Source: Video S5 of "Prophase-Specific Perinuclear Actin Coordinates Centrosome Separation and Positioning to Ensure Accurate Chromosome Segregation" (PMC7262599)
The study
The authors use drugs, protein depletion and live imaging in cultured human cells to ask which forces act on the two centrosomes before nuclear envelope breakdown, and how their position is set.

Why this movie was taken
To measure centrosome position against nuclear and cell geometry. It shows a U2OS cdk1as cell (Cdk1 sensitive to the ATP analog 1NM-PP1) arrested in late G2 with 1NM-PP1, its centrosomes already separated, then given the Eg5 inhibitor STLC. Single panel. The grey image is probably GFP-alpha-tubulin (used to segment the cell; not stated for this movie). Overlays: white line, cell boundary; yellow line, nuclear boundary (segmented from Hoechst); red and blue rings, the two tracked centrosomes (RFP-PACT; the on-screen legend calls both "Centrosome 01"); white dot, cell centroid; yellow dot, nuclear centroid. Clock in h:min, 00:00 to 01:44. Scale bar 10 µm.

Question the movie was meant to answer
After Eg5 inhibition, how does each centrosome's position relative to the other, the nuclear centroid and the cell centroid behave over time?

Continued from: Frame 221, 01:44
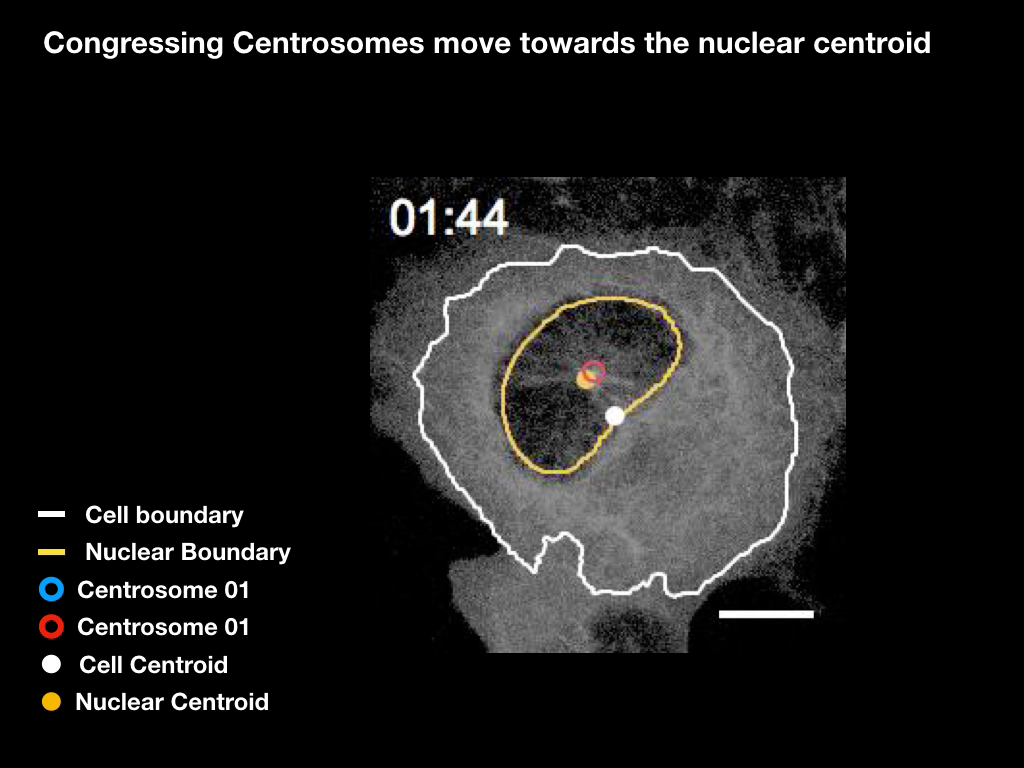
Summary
In this late-G2-arrested cell, each centrosome anchors a microtubule aster beside a nucleus that appears closed throughout. From other work, Eg5 slides antiparallel microtubules to push the asters apart (PMC8014196), while dynein, actin and microtubule pushing also act on them. With Eg5 inhibited, the centrosomes did not close steadily. Separation began near 12 µm (00:00), dipped to about 9 µm (00:09), recovered to 10–11 µm (00:14–00:34), dipped to 7.5 µm (00:39) and partly recovered to about 9 µm (00:44–00:49). The pair then collapsed from 7.1 µm (00:54) to 3.4 µm (00:59), and from 01:04 a single ring probably marks both. Microtubules (probable tubulin signal) then radiated from that site like one shared aster. It stayed within about 2 µm of the nuclear centroid until 01:44, although the visible filaments kept changing. Net inward force evidently remained, but the movie cannot assign it to dynein, actin, pushing or minus-end motors between the asters.

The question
The movie answers partly. The centrosomes approach each other through fluctuations, then probably join (compare 00:00, 00:34, 00:54 and 01:29). Relative to the nuclear centroid, they go from about 4 and 7.5 µm to about 1 µm and stay near it (01:04–01:44). The joined pair remains about 5 µm from the cell centroid, as does the nuclear centroid, so nuclear centring describes the outcome better. It does not prove a centring force: the pair's midpoint lay 0.6–2 µm from the nuclear centroid throughout, and by 01:09 the pair sat near its 00:59 midpoint, as mutual attraction alone would predict. Other limits are one cell, no untreated control, projected distances, cell outlines that shift the re-centred view (notably 00:39) and a lost second ring. In the study's companion movies, two arrested cells washed free of STLC moved their centrosomes apart to roughly 10–12 µm, which fits Eg5 sustaining separation. Another STLC-treated cell also closed its pair, but it reopened by a few micrometres at times. Causation by Eg5 loss is not proven here.

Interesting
1. The nuclear long axis turns by roughly 20–25 degrees between 00:34 and 01:29, and the centrosome axis turns in the same sense. They do not turn as one body: by 00:54 the centrosome axis has turned about 30 degrees and the nucleus only about 10. The asters may drag the envelope, or both may follow a common force. Low to moderate confidence, because nuclear shape change can mimic rotation. Test: track chromatin or nuclear-pore marks in 3D, with and without disrupting envelope dynein or LINC complexes.

2. Two dips partly reversed, but the approach from 7.1 µm did not. During it the original outer centrosome crossed the nuclear long axis to its partner's side instead of stopping beside the centroid. Opposing forces may compete until the asters are close enough for attraction to win. Low confidence: one event, and drug timing is uncertain. Test: plot closing speed against separation in many cells, especially those whose midpoint starts far from the nuclear centroid, with depletion of minus-end motors such as HSET.

3. The joined pair stays central while its visible microtubules change. Distributed forces or envelope anchorage could hold it. The holding is fairly certain, its mechanism is not. Test: displace the pair, or depolymerise microtubules, and see whether it re-centres, drifts or stays.

